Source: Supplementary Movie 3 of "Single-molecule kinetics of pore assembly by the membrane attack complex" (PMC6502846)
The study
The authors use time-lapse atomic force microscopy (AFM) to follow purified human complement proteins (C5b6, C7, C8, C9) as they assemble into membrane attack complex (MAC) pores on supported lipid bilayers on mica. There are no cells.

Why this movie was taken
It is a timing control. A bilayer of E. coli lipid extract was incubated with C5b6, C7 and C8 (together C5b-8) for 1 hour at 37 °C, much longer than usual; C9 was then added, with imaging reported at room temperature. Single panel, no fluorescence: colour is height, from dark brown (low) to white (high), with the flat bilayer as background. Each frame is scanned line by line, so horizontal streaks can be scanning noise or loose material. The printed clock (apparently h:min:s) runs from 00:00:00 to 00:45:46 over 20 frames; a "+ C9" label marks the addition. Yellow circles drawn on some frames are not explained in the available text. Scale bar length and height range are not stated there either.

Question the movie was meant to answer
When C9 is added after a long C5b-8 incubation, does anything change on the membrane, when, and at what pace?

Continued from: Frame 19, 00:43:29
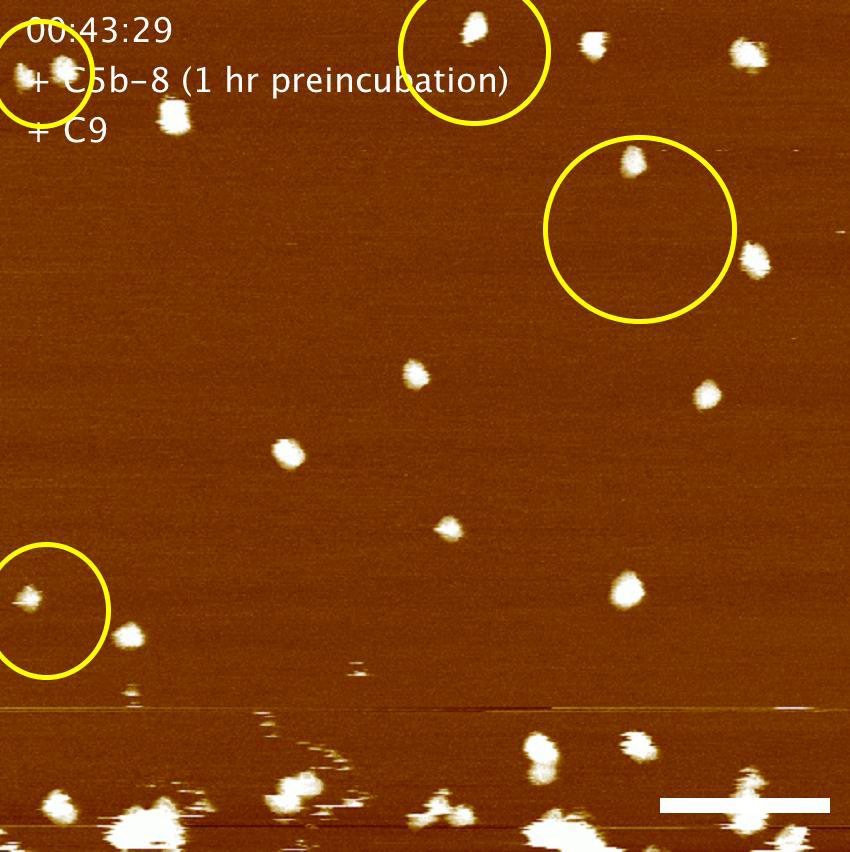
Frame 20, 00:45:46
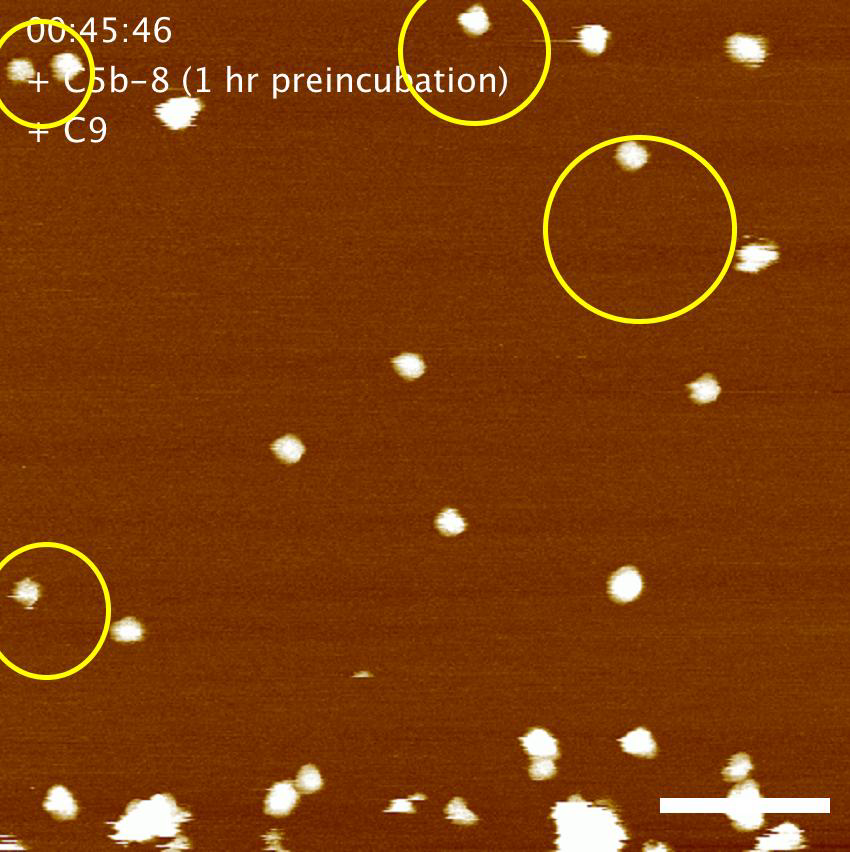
C9 has now been available for about 34 to 39 minutes, and the circled sites end with compact bodies close in size to many uncircled ones. The large-circle body covers about ten times its average area before C9 and the top-middle one about seven times, whereas most anchored, uncircled bodies have widened only about 1.3 to 2.3 times. That general widening probably reflects firmer sticking or a change in the tip, but the circled gains exceed it. The lower-left body has rounded further and is only slightly smaller than its neighbours, and the upper-left companion is now round; both stand on bilayer that was bare earlier. Late, slow C9 addition to C5b-8 is therefore plausible, which would mean that an hour's preincubation did not remove the delay.

I leaned too heavily on the missing lumen in some earlier scans: a small finished pore can look solid if the tip cannot reach its centre. Because several uncircled deposits that predate C9 look alike, roundness cannot identify a pore either.

Loose material still moves or is reshaped. The trail beside the two-lobed clump near the lower edge has gone and its lobes are better resolved, the last remnant below the lower-left circle has vanished, and an anchored deposit beside the large circle has become streaky. The movie thus ends with slow, sparse gains after C9, but no proven pore assembly.

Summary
The membrane attack complex builds a pore from a membrane-anchored C5b-8 precursor: from other work, C9 adds to it one subunit at a time to form the β-barrel wall. Here C5b-8 had an hour on E. coli lipid to form. Without C9 (00:00:00 to at least 00:06:52), the bilayer carried irregular bodies but no recognisable ring or arc. C9 arrived between 00:06:52 and 00:11:33.

A weak feature in the large circle, present before C9, stayed small until about 00:16, became a rounder patch at 00:22:58 and ended about ten times its average area before C9. The top-middle feature, also older, was about twofold larger by 00:11:33, fivefold by 00:34:21 and sevenfold by the end. A new lower-left body appeared at 00:22:58, thinned, then thickened from 00:32:04. An upper-left companion appeared between 00:29:47 and 00:32:04, slipped outward by 00:38:55, then firmed up. Its uncircled neighbour had grown about eightfold in the interval when C9 was added. Most other bodies kept their spacing as the field drifted and widened only about 1.3 to 2.3 times; some moved, probably pushed by the tip. No C9 arc was followed to closure.

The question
The movie answers this partly. After C9, a few sites change slowly and at different times. Two bodies arrive on bare bilayer inside circles, about 11 to 16 and 20 to 25 minutes after C9; two older weak features grow several-fold over tens of minutes. Their gains exceed the general widening of most uncircled bodies, though one weak uncircled body grew about fourfold, partly before C9, and another grew in the C9 interval itself. If the circled bodies are assembling complexes, long C5b-8 incubation did not abolish the delay, consistent with slow C9 binding or first insertion, although few competent precursors would look similar. In the same study's 30 °C movie, ring-like bodies appear within about two minutes of the C9 label and about two dozen are present some 25 minutes later, so assembly here is at least not visibly faster; temperature and precursor density may differ, so the rates are not directly comparable. The movie cannot prove C9 incorporation or give a rate: the addition time is imprecise, no ring is clearly resolved, and there is no C9-free control over the same period. The missing lumen is weak evidence, because even clear rings in the 30 °C movie lose and regain theirs from scan to scan.

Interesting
Many bodies present before C9 become rounder and more alike by 00:45:46. C9 may have stabilised complexes already there, so some "deposits" could be C5b-8; but because nearly all widen together, a tip change or firmer sticking is more likely for most. Confidence is low that C9 did it. Matched imaging without C9, or with insertion-locked C9, would test this.

The circled bodies change at different times, as expected if each complex waits independently for a rare step such as first C9 insertion. Confidence is low, with only four sites. Measuring waiting times over many fields and C9 concentrations would show whether the step depends on C9 binding.

The lower-left body thins and then thickens near one anchored position, and the upper-left companion shifts before it firms. Each could be a precursor that wobbles until C9 secures it, or loose protein disturbed by the tip. Confidence is low to moderate that attachment changed, and low that C9 caused it. Varying the imaging force and tracking fluorescently labelled C9 at the same sites would separate these.

